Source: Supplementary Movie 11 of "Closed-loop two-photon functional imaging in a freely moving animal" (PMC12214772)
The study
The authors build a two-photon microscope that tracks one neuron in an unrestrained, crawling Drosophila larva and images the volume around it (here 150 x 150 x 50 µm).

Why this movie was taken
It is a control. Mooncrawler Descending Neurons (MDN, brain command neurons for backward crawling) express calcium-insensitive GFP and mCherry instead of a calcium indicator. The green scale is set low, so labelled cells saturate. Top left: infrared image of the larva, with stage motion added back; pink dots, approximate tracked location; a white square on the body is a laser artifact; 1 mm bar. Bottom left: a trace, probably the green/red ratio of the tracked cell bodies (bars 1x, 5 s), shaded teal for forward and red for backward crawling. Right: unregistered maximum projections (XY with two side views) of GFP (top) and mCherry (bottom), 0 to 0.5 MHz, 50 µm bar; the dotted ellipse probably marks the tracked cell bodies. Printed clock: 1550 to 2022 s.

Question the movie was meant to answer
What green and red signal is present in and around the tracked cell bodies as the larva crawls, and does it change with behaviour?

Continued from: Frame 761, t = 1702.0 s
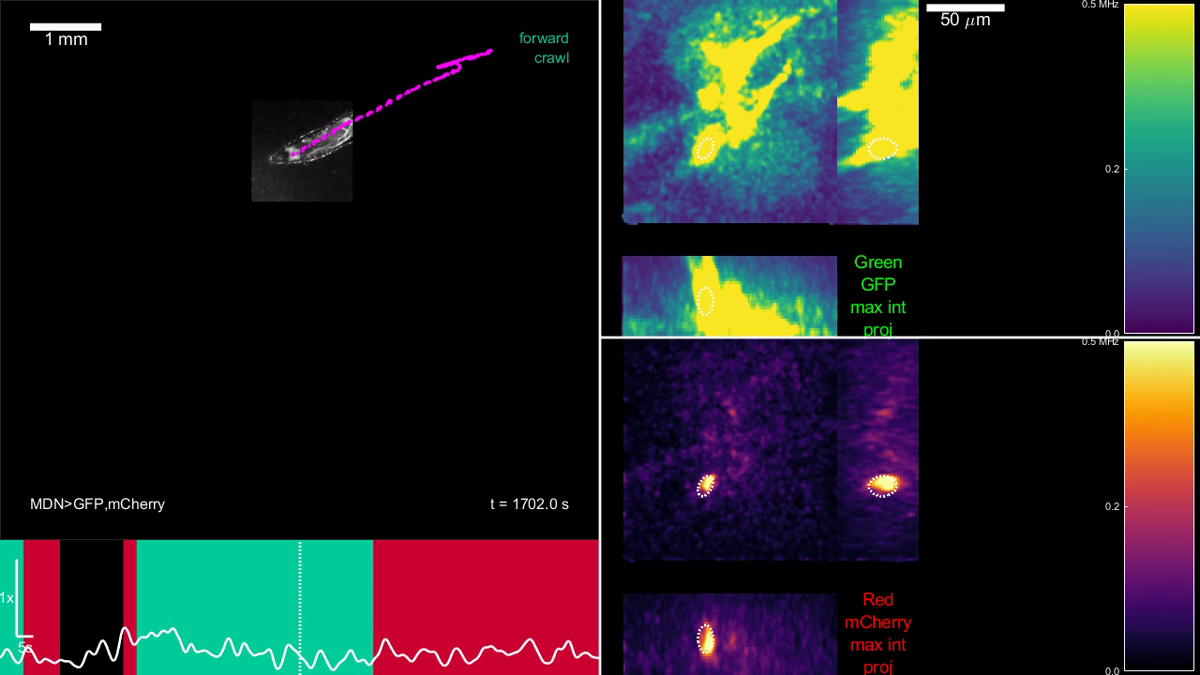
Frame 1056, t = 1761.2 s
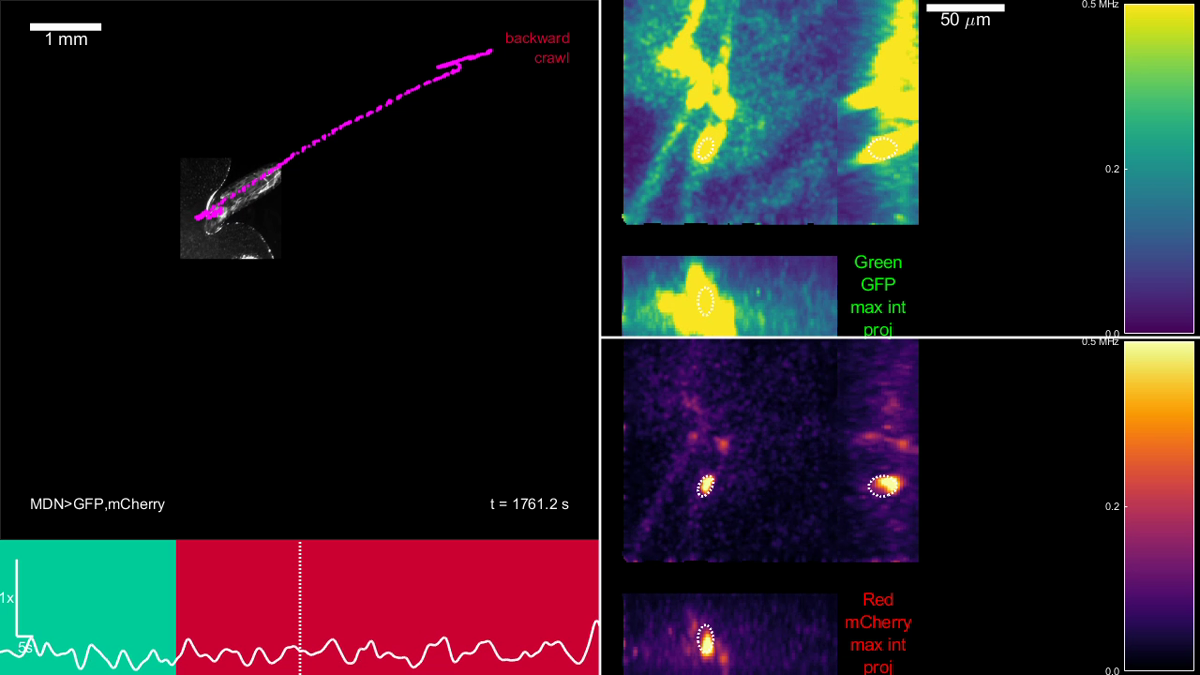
The larva crawls forward about 1.5 mm, then switches to backward crawling at about 1724 s. It backs up in discrete steps of about 0.1 mm, near 1727, 1737, 1748 and 1758 s, and slips partly forward between them, so its net retreat is only about 0.3 mm. A curved bright line meets its head soon after the reversal, probably the edge of a liquid film, and may have prompted it, but no contact can be seen clearly.

The tracked MDN's ratio shows no sustained step, but it bumps up within a second or two of each backward step, near 1728, 1739, 1749 and 1759 s. This false signal is therefore tied to the movement: with a calcium indicator it could pass for a command neuron firing once per backward wave.

The brain moves with the steps. From the second step on, the labelled branches swing by roughly 15–25° around the tracked soma and then turn back over several seconds, while the processes leading away from the soma are lost and reappear. Faint mCherry follows these processes, fitting dim mCherry or bleed-through. The soma's mCherry stays bright and mostly within its ellipse, so the cell is tracked through each swing.

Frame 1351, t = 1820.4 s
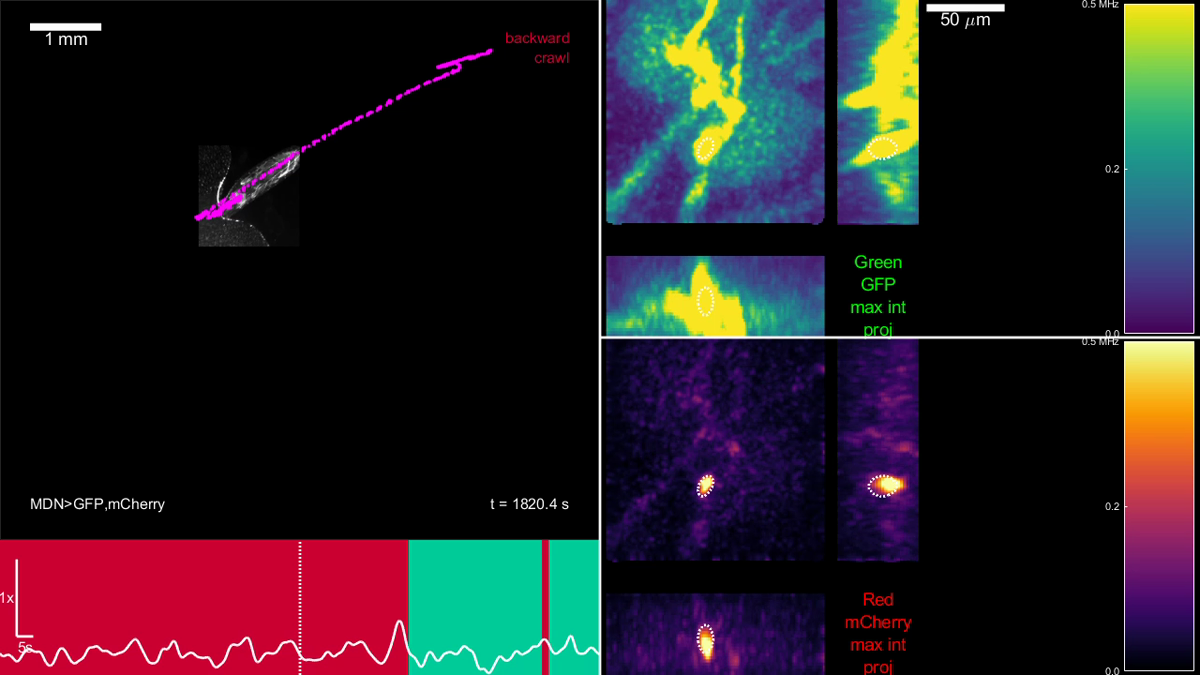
The larva keeps backing up for the whole minute in separate steps, near 1770, 1779, 1789, 1799 and 1813 s, but slips forward between them and retreats only about a third of a millimetre, roughly along its earlier path. The tracked MDN's ratio shows no sustained rise, so a long backward bout alone does not hold it up. It does bump with most of these steps, near 1771, 1782, 1804 and 1817 s; only the step near 1789 s brings little change. With a calcium indicator, these bumps might pass for wave-locked bursts. They reach less than the early false peak, but not by much.

The brain swings with the stepping and then turns back. The two GFP-rich processes leading away from the soma are lost or broken up by about 1771 s. A ring-like GFP profile with a beaded process appears beside the soma near 1780 and 1800 s, around backward steps, so it is probably a structure brought into the volume by the swing rather than a new one. By 1810 s the long processes are back.

Faint mCherry again follows some of these structures, so bleed-through remains possible. The soma's mCherry stays bright but off-centre in depth, so the tracker keeps the cell.

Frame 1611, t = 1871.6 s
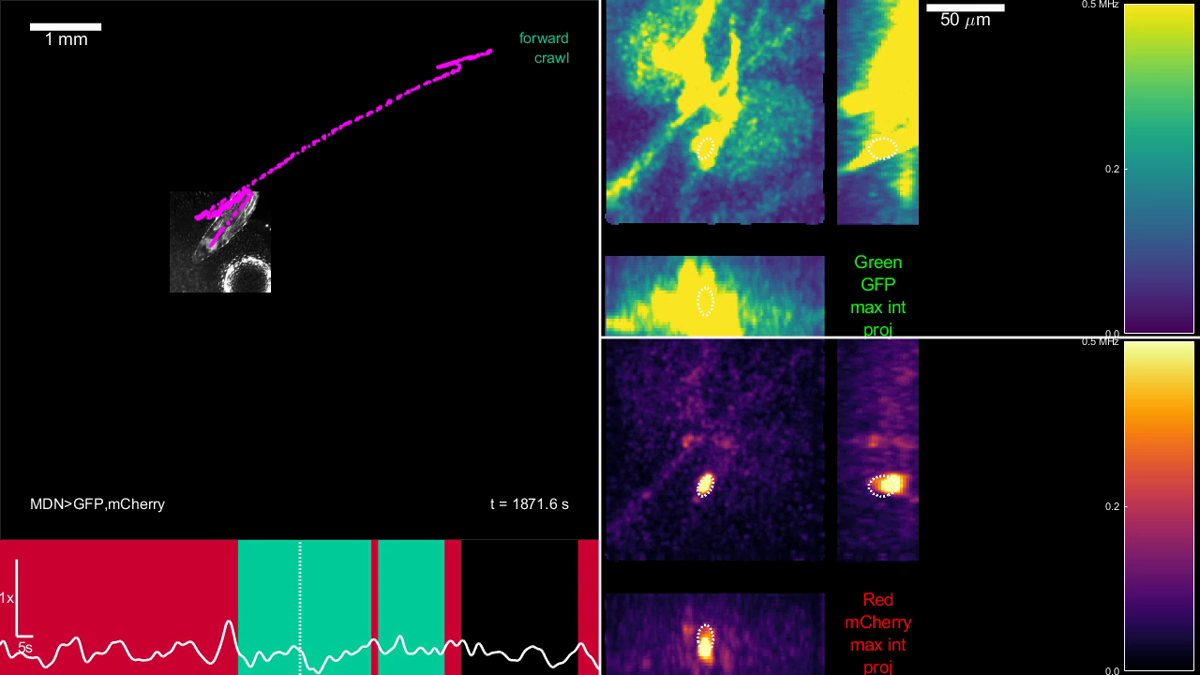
The larva takes its last backward steps near 1832 and 1847 s, then bends its head to one side at about 1849–1851 s and from about 1853 s crawls forward roughly 0.9 mm on a heading steeper than its earlier run. The long reversal thus ends in a head turn and a change of course.

The tracked MDN's ratio makes a broad bump near 1834–1838 s, after the first of these steps, then its tallest peak so far at about 1850 s, while the larva is still scored as backward. It has fallen most of the way by the switch. With a calcium indicator, this could pass for a last command burst before the reversal ends; forward crawling then brings no step in the ratio.

The brain swings by about 40° between 1846 and 1852 s, as the larva steps back and bends its head, and the peak falls within this swing. Movement is therefore its likely cause. GFP-rich branches and the ring-like profile rearrange around the soma, which stays distinct at a higher green scale. The medial mCherry spots and background brighten near 1864 s with only a slight change in ratio. The soma's mCherry remains bright, still off-centre in depth, so the tracker holds the cell.

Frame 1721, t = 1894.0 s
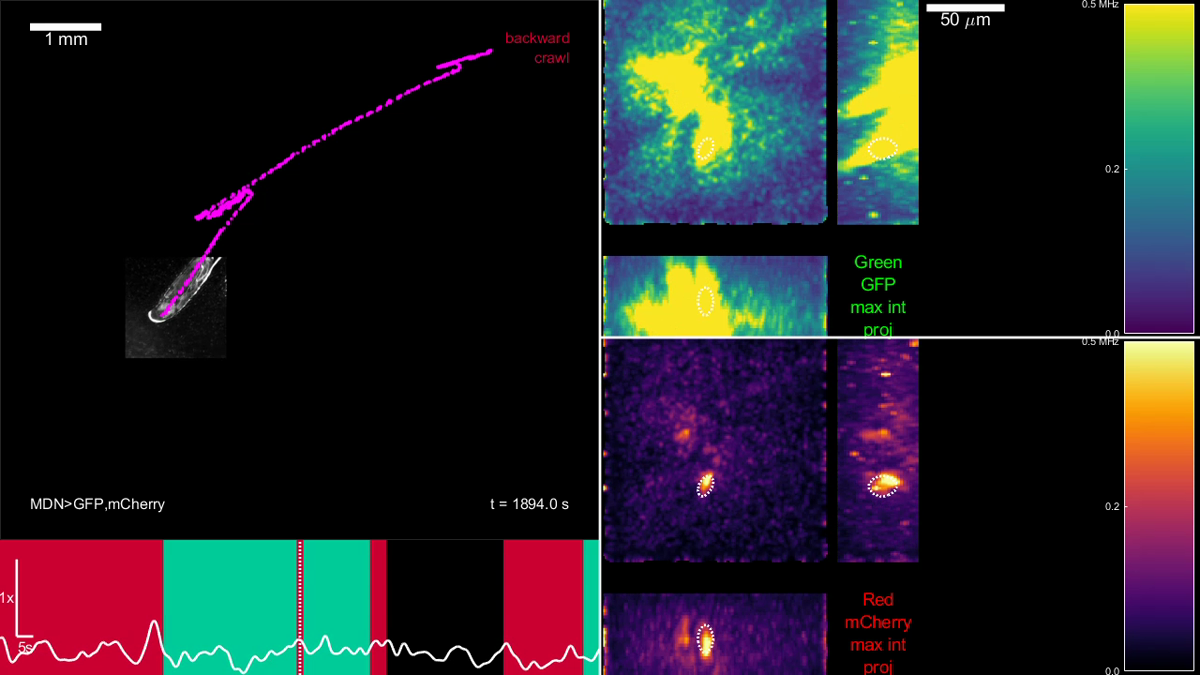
The larva crawls forward about 1.1 mm, then sweeps its head: the head turns slightly to one side at about 1893 s, and the larva is scored as backward for roughly two seconds from then while its head end becomes blunt. The bright curved edge around the head moves with it, so it is more likely the head's own outline, or liquid clinging to it, than a fixed barrier.

The tracked MDN's ratio first sinks to its lowest point so far, near 1877 s, then drifts up to a modest bump at the reversal, well below the 1850 s peak. The rise begins while the larva is still moving forward, so it needs no change of direction.

The brain tilts and turns: the GFP-rich process running away from the soma fades after about 1876 s and is lost by 1894 s, while saturated GFP becomes a broad mass and the labelled branches have begun to swing around the soma. At the reversal, the soma's mCherry looks smaller and dimmer but stays within its ellipse, and a medial red spot brightens. Bright edge voxels again fit uneven sampling; a weaker red reference may contribute to the bump.

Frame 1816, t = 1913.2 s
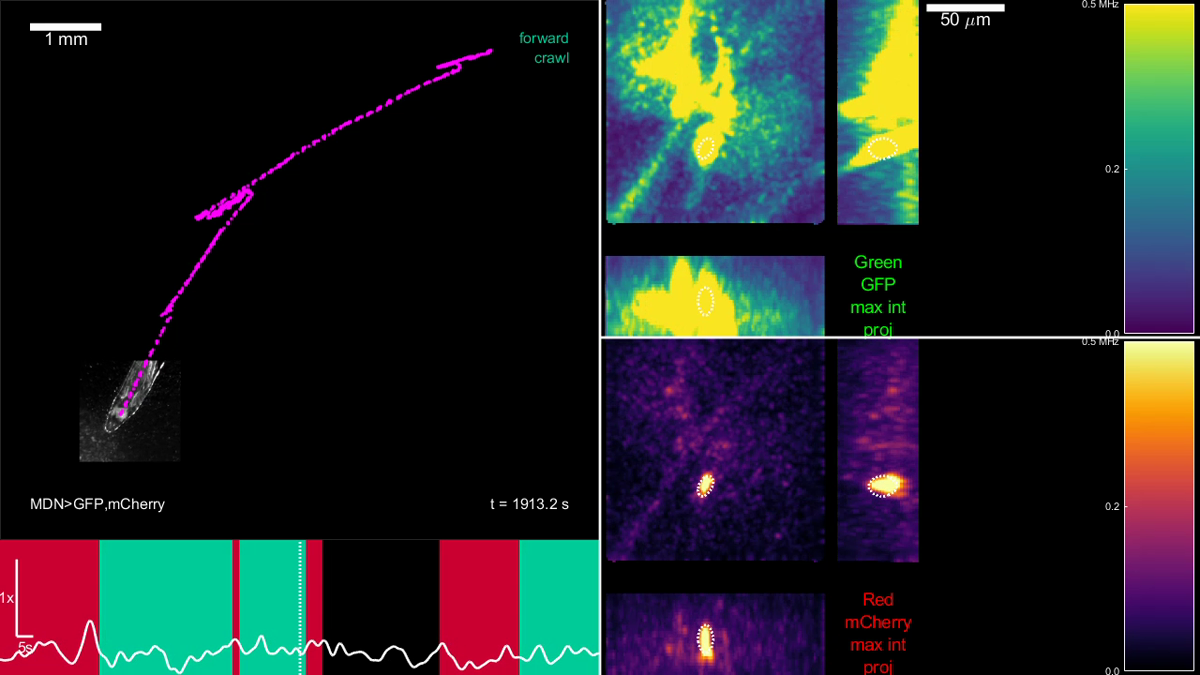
The larva completes its head sweep: by about 1895.6 s its head has bent to the opposite side, and it then crawls forward along a slightly steeper heading. It covers about 1.5 mm, faster than in the previous stretch, with another backward bout scored only about two seconds ahead. The sweep and small course change fit a larva sampling directions before resuming.

The brain swings with the head, by roughly 20° more at 1894–1896 s, then turns back over several seconds. The tracked MDN's ratio is falling during this swing, and only later makes one modest bump near 1902 s before settling to a low ripple. With a calcium sensor, that bump could pass for weak firing, but the larva's forward crawling is unbroken.

The GFP-rich process leading away from the soma reappears faintly by 1897 s, is continuous by 1907 s and is joined by a finer one at 1913 s, while the broad mass resolves into branches. Faint mCherry follows the longer process, again fitting dim mCherry or bleed-through. The soma's mCherry recovers to become bright and compact in its ellipse. The ratio falls through most of the swing, so reorientation need not produce a false transient.

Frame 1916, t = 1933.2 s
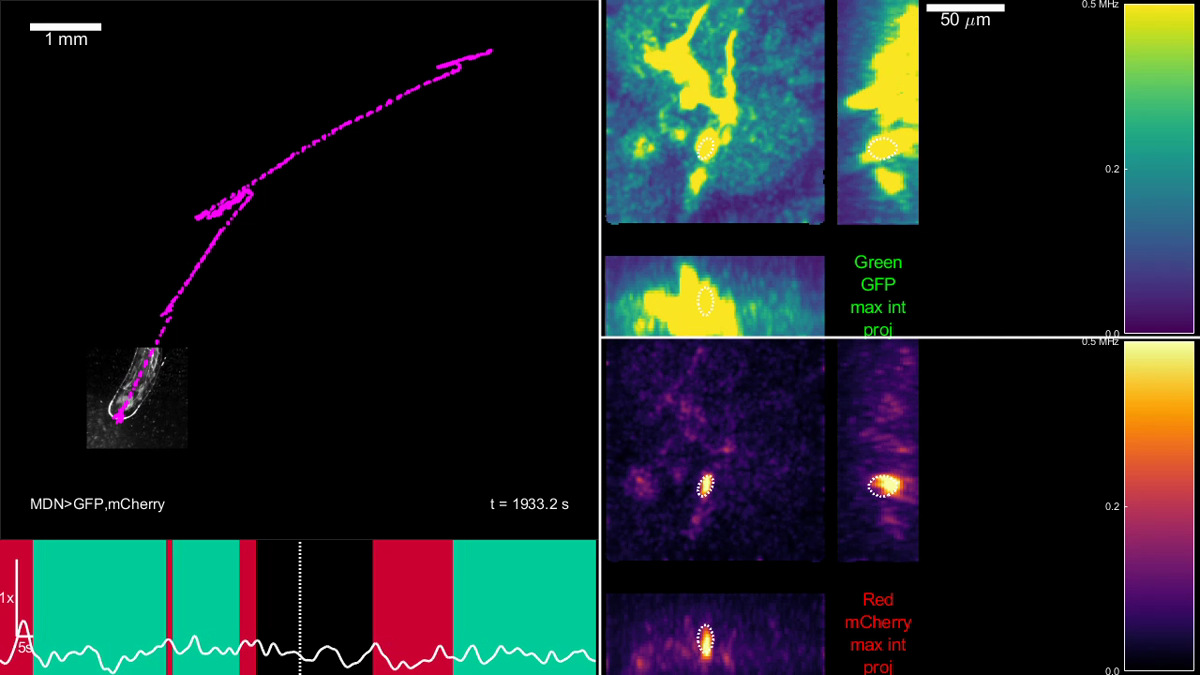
The larva makes a five-second backward bout from about 1915 s, then stops scored crawling. Its head bends one way at about 1915.6 s, then the other way by 1919.6 s, and stays bent until at least 1929 s before looking blunt and straighter by 1933 s. This is probably a pause with a head sweep, which larvae use to sample a new heading. It hardly retreats in the bout itself, but draws back about 0.2 mm during the pause.

The tracked MDN's ratio climbs at backward onset to a modest double bump that spans the bout, near 1917 and 1920 s, makes another near 1925 s and sinks afterward. With a calcium indicator this could pass for a weak command signal during a reversal, though it is smaller than the early false peak.

The brain swings sharply with the first head bend and keeps rocking: a long straight process is strong at 1922.8 s, lost at 1926 s, back at 1929 s and gone at 1933 s. At 1922.8 s it crosses most of the field, faint in mCherry too; autofluorescent trachea or nerve is more likely than an MDN neurite.

By 1933 s separate GFP profiles appear around the soma, one matched by diffuse mCherry, possibly another labelled cell. The soma's mCherry is narrower and off-centre in depth but still tracked.

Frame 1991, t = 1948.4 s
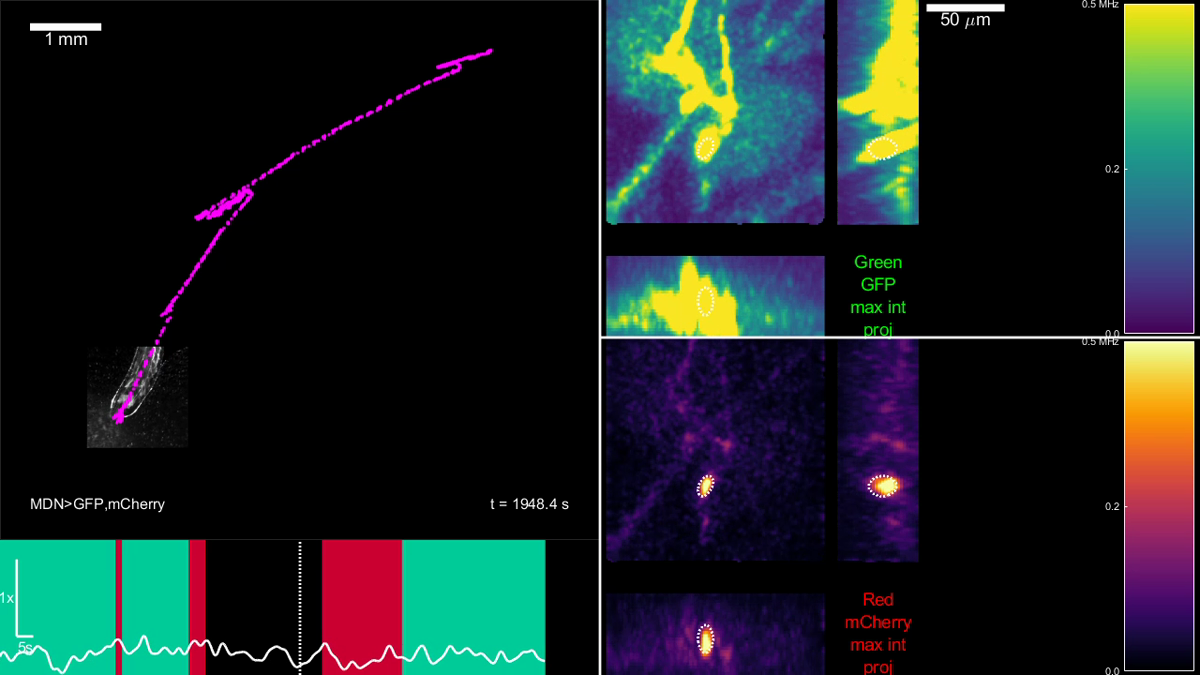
The larva stays outside scored crawling and barely moves, so the pause begun after its last backward bout continues; the next backward bout is scored about six seconds ahead. The tracked MDN's ratio makes a shallow bump near 1941 s, then dips by 1948 s and is about to rise again. With a calcium indicator, that rise could be misread as a command building before backward crawling.

The brain probably keeps rocking although the body stays put, perhaps through small head or internal movements. The long straight process returns by 1935.6 s, disappears at 1942.8 s and is back by 1945.2 s, with faint mCherry along it again. Separate GFP profiles beside the soma show the reverse pattern, so they may be oblique views of this process or neighbouring structures entering the volume as it leaves; my suggestion of another labelled cell is less certain.

At 1948.4 s the soma's mCherry is bright and better centred in depth, so the dip fits a strong red reference with little overlapping GFP.

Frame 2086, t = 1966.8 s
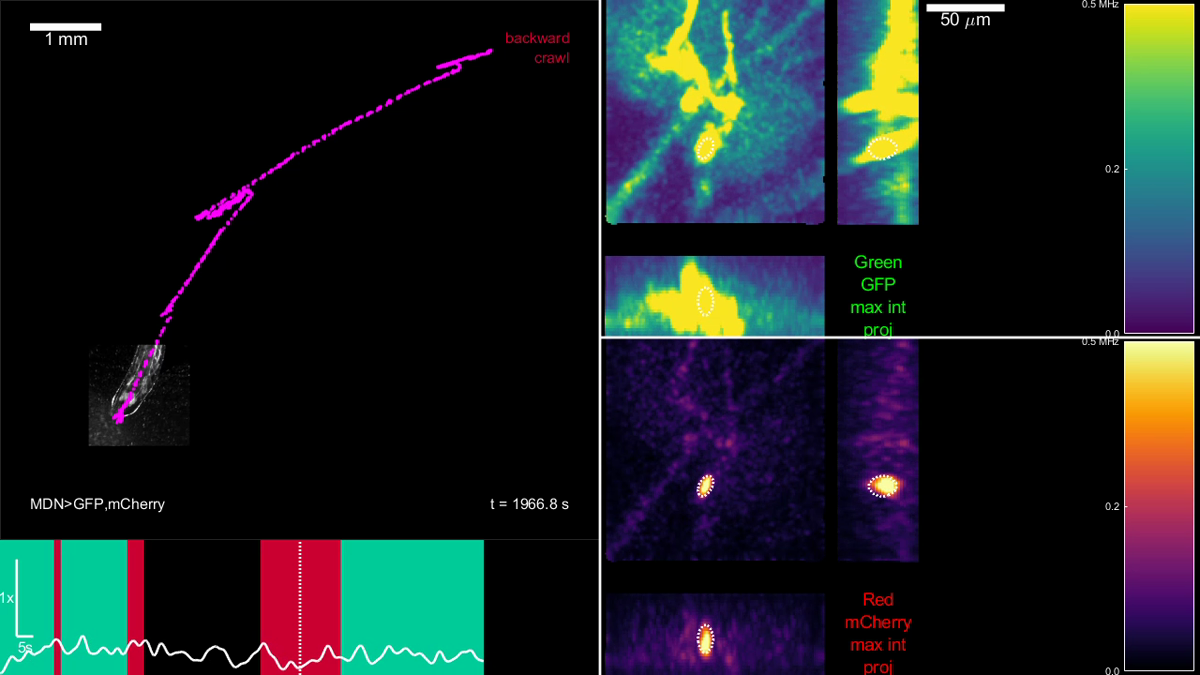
The larva goes from its pause into a backward bout at about 1955 s but hardly retreats: neither its body nor the tracked position shifts appreciably in 12 s. The tracked MDN's ratio rises from its 1948 s dip to a modest peak at backward onset, then falls back to a low, rippling level by 1966.8 s with the bout only half over. With a calcium indicator this could pass for a brief command burst launching a backward bout; here it cannot be calcium.

The brain probably rocks at that moment. The long straight process is lost at 1954.8 s, while separate GFP profiles appear beside the soma and the surrounding tissue brightens. The process is back by 1958 s and stays, fading slightly by 1966.8 s. Displacement therefore coincides with the bump, and a steadier brain with the low ratio, though earlier rocking produced only shallow bumps, so it is not a sufficient cause.

The soma's mCherry stays bright and well centred, including in depth, so tracking loss is unlikely.

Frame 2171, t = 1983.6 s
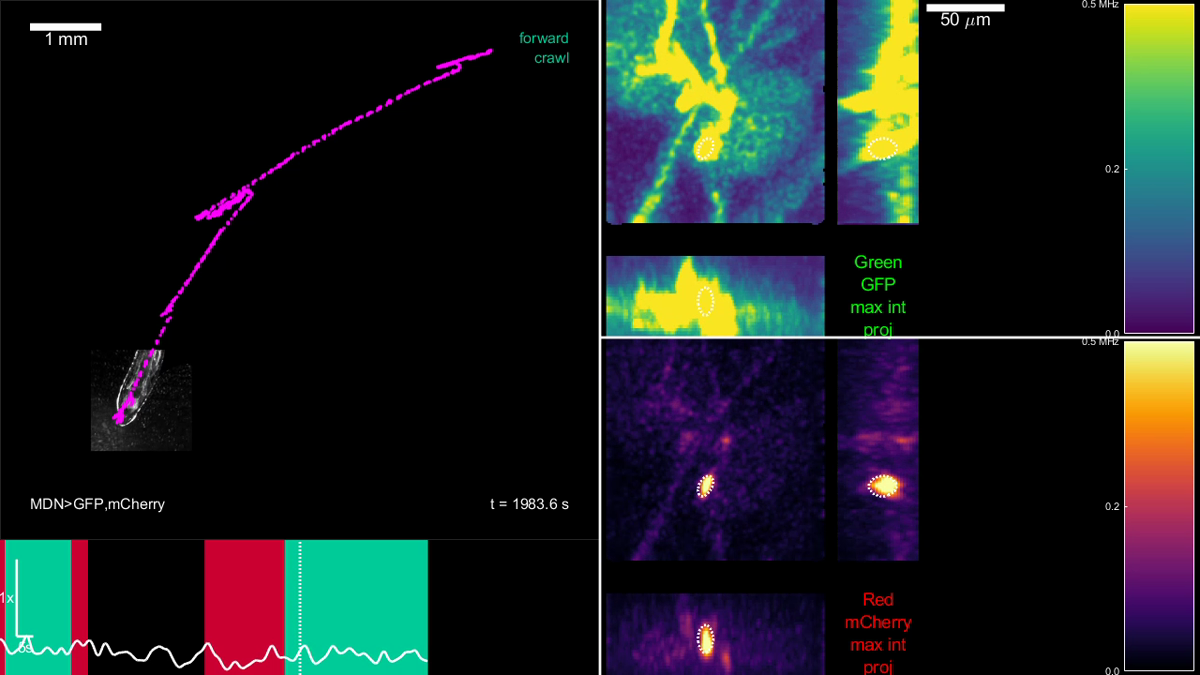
The larva ends its 24 s backward bout at about 1979 s and is scored as crawling forward, but it has barely moved, so this is a change of motor state with little travel so far. Its head end, blunt during the bout, extends and points along a slightly different line by 1983.6 s. The tracked MDN's ratio makes a modest bump near 1975 s, sinks to a low near 1981 s, just after the switch, then climbs to a bump of the same height now. Equal bumps on both sides of the switch show that the direction of crawling does not set the ratio; both are well below the early false peak.

The brain rotates by about 15° between 1972 and 1976 s, coinciding with the first bump. The long straight process breaks up at 1972.4 s and returns by 1975.6 s at a steeper angle, joined by a finer process beyond the soma. By 1983.6 s the soma's GFP merges in depth with the overlying neurites on this saturated scale.

The straight process also continues faintly past the MDN branches in mCherry, strengthening the case for trachea or nerve, though not proving it. The soma's mCherry remains bright and within its ellipse, so the cell is still tracked.

